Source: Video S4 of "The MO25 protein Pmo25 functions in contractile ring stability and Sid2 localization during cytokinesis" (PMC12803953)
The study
The authors ask what Pmo25, an essential protein of Schizosaccharomyces pombe, does during cytokinesis, by imaging cells in which it is mutated or deleted.

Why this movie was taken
It is the wild-type (pmo25+) control for a companion movie of pmo25 deletion cells. Both come from spores of a heterozygous diploid, separated by tetrad dissection and grown on rich agar at 25°C. GFP-Psy1 (green) marks the plasma membrane. Rlc1-tdTomato (myosin-II regulatory light chain, marks the contractile ring) and RFP-Atb2 (alpha-tubulin, marks microtubules) share the red channel. Three panels show the same field: left, merge; middle, Rlc1 and Atb2 in grey; right, GFP-Psy1 in grey. Each frame is a maximum projection of 7 confocal planes 1 µm apart, one every 8 min; the printed clock runs from 0 to 168 min, with 0 being the start of filming. Scale bar 5 µm.

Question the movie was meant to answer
How do the Rlc1 and plasma-membrane signals at the division site change over time in wild-type cells?

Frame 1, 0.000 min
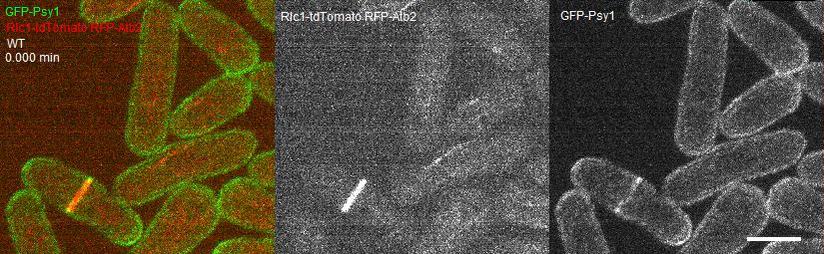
Fission yeast cells grow as rods and divide at the middle by closing a ring of actin and myosin-II while building a septum behind it. In other work, the ring assembles from cortical nodes during mitosis, matures, then constricts as vesicles deliver membrane and the glucan synthases that make septum wall. Glucanases later digest the primary septum so the daughters part. Rlc1 reports the ring, Atb2 the spindle or interphase microtubules, and the syntaxin Psy1 the plasma membrane, including new membrane at the cleavage plane. This pmo25+ strain sets the normal timing of ring closure, membrane closure and separation against which the deletion can be judged.

One cell already has a compact, fully assembled ring: Rlc1 forms a single intense bar, a ring seen edge-on, still spanning most of the cell width. Psy1 is enriched in the same plane, most strongly at the cell edges, so membrane is probably already being added there and ingression is either about to start or just beginning. No spindle is evident in this cell, though the Atb2 signal is faint. The other cells outline evenly with Psy1 and lack rings, consistent with interphase; the long neighbour holds a bright streak about 4 µm long running beside one flank, probably an interphase microtubule bundle.

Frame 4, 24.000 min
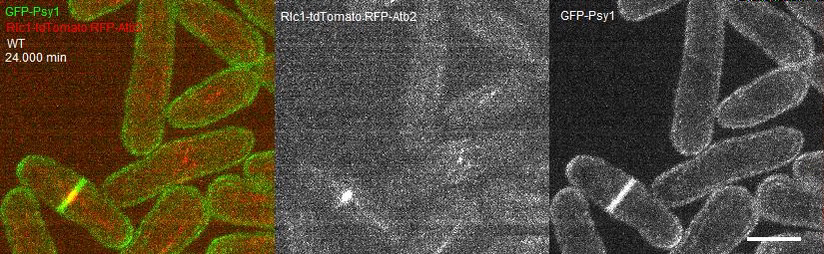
The dividing cell is now well into ring constriction, and membrane is accumulating at the cleavage plane as the ring closes. The Rlc1 bar shortens in each frame, from about 3.6 µm to roughly 1.3 µm, at a fairly steady pace of about 0.1 µm in diameter per minute. Shortening is already visible by 8 min, so the ring was at or near the onset of constriction when filming began. Psy1 brightens and thickens across the full cell width, most sharply in the first 8 min. This fits vesicle delivery building two membrane layers behind the ring, although an edge-on projection cannot show whether a central opening remains; the persisting Rlc1 suggests it does. Myosin tension and inward septum growth probably drive closure together.

Faint Atb2 lines extend along the cell axis on both sides of the ring, probably microtubules of the daughter compartments. In the long neighbour, the earlier streak fades into weaker, shifting lines, as dynamic interphase bundles would; bright mid-cell spots at 24 min may mark mitotic entry.

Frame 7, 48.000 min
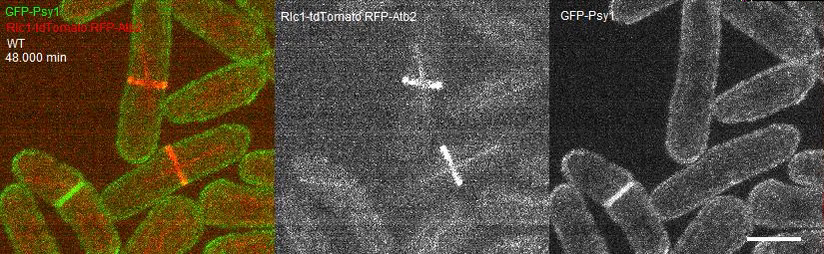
The first cell completes ring constriction between 24 and 32 min: Rlc1 disappears from the division plane, leaving only a short streak to one side in one daughter, probably microtubules. Psy1 still spans the plane, so closure is probably complete or nearly so. The plate weakens modestly from its peak at 24 min while the rest of the cortex keeps its signal, perhaps because delivery has slowed or Psy1 is being retrieved. At 48 min one daughter has tilted about 15° and a notch opens at one end of the still intact plate, so the side wall has probably begun to give way there first.

The long neighbour and the upright cell beside it build new rings, confirming the suspected mitotic entry. Rlc1 gathers from a patchy, broad mid-cell band at 32 min into tight bars by 48 min, fitting node condensation by actomyosin pulling. Short, bright Atb2 spindles at 32–40 min become long, thin lines through the ring plane, indicating anaphase B. Neither new ring has obvious Psy1 enrichment, so ring assembly clearly precedes membrane accumulation here.

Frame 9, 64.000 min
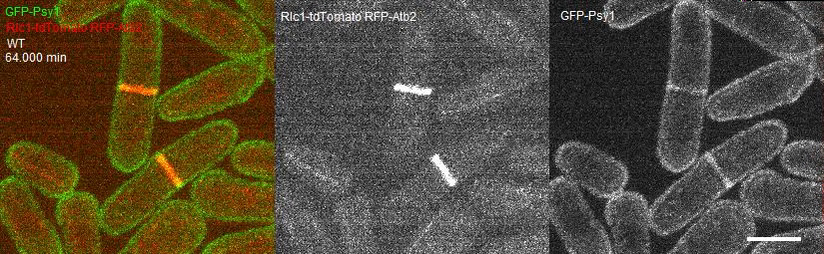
The first cell's daughters finish separating between 48 and 56 min, roughly 16–32 min after Rlc1 left the division plane, which confirms that closure was complete. The straight Psy1 plate becomes two rounded new ends with signal close to that of the rest of the cortex. This abrupt change fits glucanases digesting the primary septum and surrounding wall until turgor bulges the new ends outward. One daughter now shows an axial Atb2 line, probably an interphase bundle.

The two younger rings pass from maturation toward constriction. At 56 min both still span the cell and both cells keep a faint spindle trace, while Psy1 is barely enriched at the long neighbour's ring edge. By 64 min spindle lines are gone, Psy1 marks both planes, and the Rlc1 bars are brighter. The long neighbour's ring has shortened to about 3.3 µm from 3.8 µm, and the upright cell's to about 3.5 µm from 3.75 µm. Membrane accumulation therefore starts close to constriction onset, around the time the spindle breaks down, as expected if mitotic exit signalling licenses septation.

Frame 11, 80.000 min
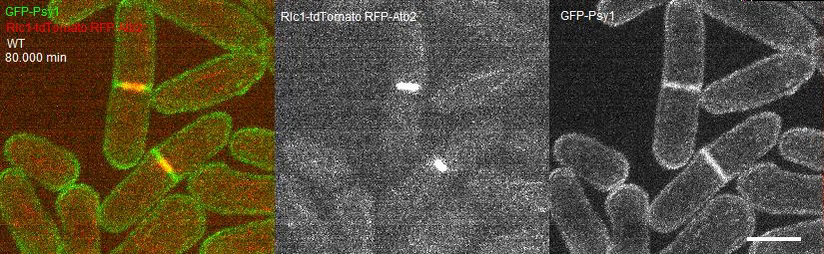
Both younger cells are now constricting their rings and leaving Psy1-rich membrane behind them, repeating the first cell's sequence. The long neighbour's Rlc1 bar shortens from roughly 3.3 µm to about 1.4 µm since 64 min, about 0.12 µm in diameter per minute, while the upright cell's goes from about 3.5 to 2.1 µm, nearer 0.08 µm per minute. Both had begun to narrow by 64 min, so the upright cell's lag of around 8 min probably reflects slower closure at least as much as a later start. The first cell's rate lies between the two.

Each ring stays near the middle of its cleavage plane, so closure is roughly concentric, and Psy1 extends beyond both Rlc1 ends to the cell sides, as expected for membrane lining an ingrowing septum. In the long neighbour, Psy1 rises most steeply by 72 min and is then strong across the whole width, so membrane accumulates early in constriction, probably through exocytosis. Rlc1 stays bright and compact as the rings shrink. Its display is near saturation, so whether myosin becomes denser or leaves in proportion to the shrinking circumference cannot be judged.

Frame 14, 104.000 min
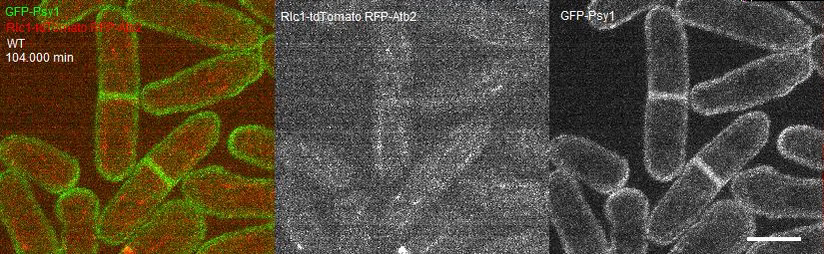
Both younger cells finish ring constriction and disassemble their rings, leaving a continuous Psy1-marked division plane. In the long neighbour, Rlc1 has dimmed to a remnant about 1.2 µm wide by 88 min and is gone by 96 min. Myosin therefore leaves as the ring approaches its smallest resolvable size. The upright cell's ring is still bright and roughly 1.8 µm wide at 88 min, yet also absent by 96 min. The first cell likewise lost a bright ring of about 1.3 µm within one interval. Steady closure at 0.1 µm per minute would have left a visible ring, so the last stage either speeds up or ends with the ring dispersing before full closure; the 8-min sampling hides which.

Psy1 still spans both planes at 104 min, somewhat weaker than at 88 min and less sharp in the upright cell, and neither pair has parted. The membranes have probably sealed while the septum matures, as in the first cell. Faint axial Atb2 streaks in the daughters suggest interphase microtubules re-forming. At the lower field edge, a patchy Rlc1/Atb2 signal becomes more compact, possibly another ring or spindle.

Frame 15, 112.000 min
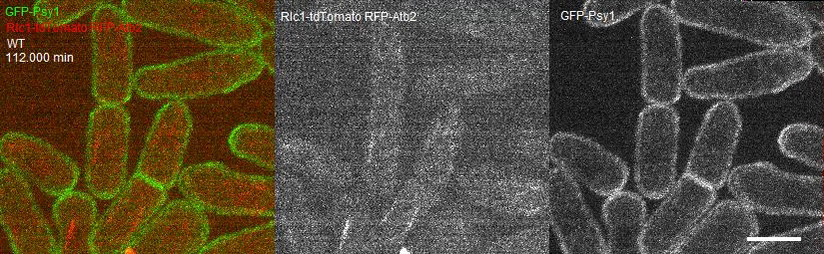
One younger pair of daughters has now separated, and the other is coming apart unevenly, so wall breakdown has taken over from membrane closure. In the upright pair, the straight Psy1 plate at 104 min is replaced by two convex new ends that touch only at their tips, probably because glucanases dissolved the primary septum and turgor bulged the freed walls. Rlc1 left this plane between 88 and 96 min, putting separation 8–24 min later, compatible with the first cell's timing.

The oblique pair keeps a bright Psy1 plate, but its upper daughter has pivoted about 30° while the lower one holds its axis, and its corner has rounded on one side, opening a notch. The surrounding wall has probably given way there first, leaving the other side as a hinge, much as the first cell tilted just before it parted.

Axial Atb2 streaks in the lower daughter of the oblique pair fit interphase bundles. One of the first cell's daughters gains a bright axial Atb2 line; having been born about an hour earlier and lacking a ring, it more likely holds an interphase bundle than a spindle.

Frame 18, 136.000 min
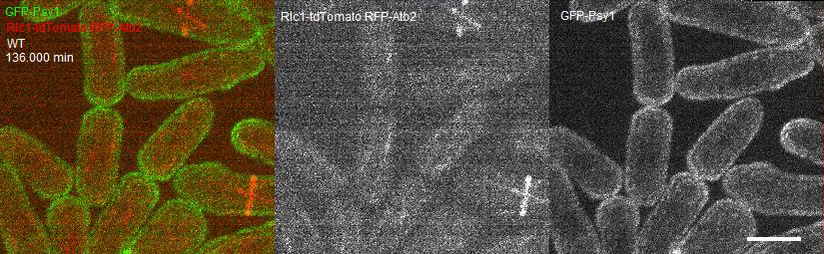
The oblique pair finishes separating while two further cells, at the right and upper field edges, enter mitosis and build rings. By 120 min the oblique pair's Psy1 plate has become two rounded ends, and the upper daughter has swung back about 20°, close to its original line. The remaining wall hinge has therefore probably yielded, releasing the bend, roughly 16–32 min after Rlc1 left the plane, bracketing the first cell's timing.

In the right-hand cell, fine Atb2 streaks give way to a short axial bar at 120 min, consistent with interphase microtubules being replaced by a spindle. Rlc1 gathers into an uneven mid-cell band by 128 min and a tighter bar spanning about 3.7 µm by 136 min, crossed by a thinner, longer spindle suggesting anaphase B. The upper cell follows with a patchier ring. Neither site gains clear Psy1, again placing ring assembly before membrane accumulation. The cell cut by the lower field edge is further along: Psy1 becomes intense at its division site from 120 min, and the Rlc1 focus there is gone by 128 min, probably as the ring draws inward out of view.

The first cell's daughter loses its bright axial line without forming a ring, favouring an interphase bundle.

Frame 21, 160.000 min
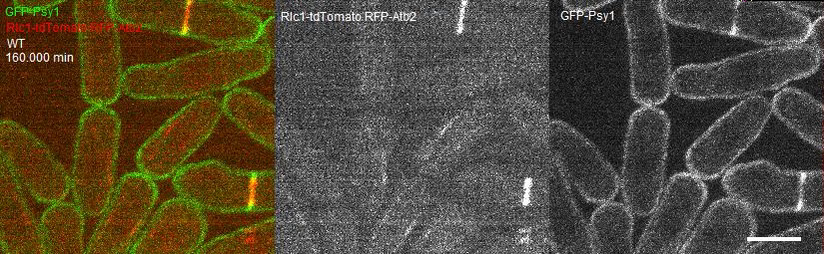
The right-hand cell moves from ring maturation into constriction, and the upper cell follows about one frame behind. In the right-hand cell, the Rlc1 bar stays near 3.7 µm at 144 min while the spindle line fades, and Psy1 first appears as spots at the ring's edges. With the spindle gone by 152 min, a thin Psy1 line spans a barely shortened ring. This is probably a shallow hoop of membrane seen edge-on, not a finished partition. By 160 min Psy1 is thick and bright and Rlc1 has shortened to about 2.6 µm, at roughly 0.1 µm per minute. Membrane delivery therefore begins before measurable constriction, while spindle remnants persist. This agrees with other work, in which Psy1 starts to accumulate at the cell equator during ring maturation [PMC4833314].

The upper cell's patchy ring tightens by 144 min and gains Psy1 by 160 min. Separated daughters keep axial Atb2 bundles, and the oblique pair's upper daughter lengthens by roughly 1 µm, consistent with interphase tip growth. A new patchy mid-cell signal at the lower right may mark another mitotic entry.

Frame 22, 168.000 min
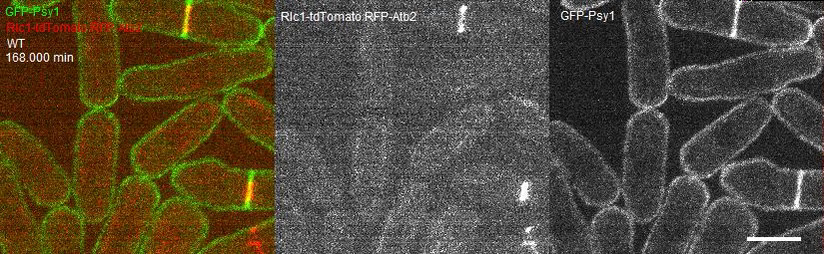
The right-hand cell is now midway through ring constriction, and the upper cell has begun. In the right-hand cell, the Rlc1 bar shortens from about 2.6 to 1.8 µm, again roughly 0.1 µm per minute. Psy1, brightest at the cell sides at 160 min, is now almost uniformly strong across the plane and extends beyond both ends of the ring. This fits continued vesicle delivery building a deeper membrane fold as the septum grows inward.

The upper cell's ring has drawn in from the cell edges, and its Psy1 line has become stronger and more continuous, so membrane accumulation again accompanies early constriction. At the lower right, the patchy signal brightens into mid-cell clusters without clear Psy1, probably a ring assembling, though a spindle may contribute.

Filming ends before these rings close. Together with the earlier divisions they give the wild-type order: ring assembly, Psy1 arrival at or just before constriction onset, Rlc1 loss, then daughter separation.

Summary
Fission yeast cells divide by closing an actomyosin ring while vesicles supply membrane and wall enzymes to the septum, which is later digested to free the daughters. The first cell began with a complete ring, constricted it from about 3.6 to 1.3 µm at about 0.1 µm in diameter per minute, lost Rlc1 between 24 and 32 min, and separated between 48 and 56 min. Two neighbours showed the earlier steps. Rlc1 condensed from patchy bands at 32 min into tight rings by 48 min as their spindles elongated. Psy1 strengthened as spindles disappeared and constriction began, around 56–72 min. Rlc1 was gone from both by 96 min, leaving continuous Psy1 plates, and the daughters parted by 112 and 120 min. Two more cells built rings from about 128 min and were constricting them at 168 min; another, cut by the lower field edge, went from patchy Rlc1 to intense Psy1 between 96 and 128 min. Plates became convex new ends, probably through glucanase digestion and turgor. Daughters regained axial Atb2 lines, consistent with interphase microtubules.

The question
The movie answers it clearly for a few wild-type cells. Rlc1 arrives first, tightens into a ring (32–48 and 128–136 min), waits roughly 8–24 min, shortens at about 0.1 µm per minute and vanishes about 24–40 min after constriction starts. Psy1 is not clearly enriched during assembly. It appears at the ring edge at or just before constriction onset (56–64 and 144–152 min), brightens across the plane during constriction, and outlasts Rlc1 (32–48 and 96–104 min). The plate resolves into two new ends about 8–32 min after Rlc1 loss (48–56 and 104–120 min). The 8-min interval and edge-on projections leave the exact moment of membrane sealing unresolved. Comparison with the deletion requires the companion movie.

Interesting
1. Two of three pairs separated asymmetrically. One daughter of the first cell tilted about 15° with a notch at 48 min; in the oblique pair a daughter pivoted about 30° at 112 min, then swung back about 20° once free. Wall digestion may be uneven around the circumference, or neighbours may push from one side. The pivots are clear, the cause uncertain. Imaging tagged glucanases Eng1 and Agn1 in isolated and crowded cells would separate these.

2. In all three completed divisions the Psy1 plate weakened by roughly a fifth between late constriction and separation, while the field-wide Psy1 signal stayed steady, which argues against bleaching. Psy1 may be endocytosed, diffuse away, or receive less supply. In other work both delivery and endocytosis continue at the division site until separation [PMC4833314], so a shift in their balance is plausible. I am moderately sure of the decline, although focus could contribute. FRAP, or quantifying Psy1 in endocytosis mutants, would test this.

3. Rings shortened at broadly similar rates (about 0.08–0.12 µm per minute mid-constriction), yet all three vanished within 8 min from widths of about 1.2–1.8 µm. The last stage may accelerate, or the ring may disperse before closing fully. Confidence is moderate that loss is abrupt, low for which cause, and the one ring that dimmed first hints at dispersal. Faster imaging of vertically trapped cells, with rings viewed face-on and a septum synthase marker, would decide.

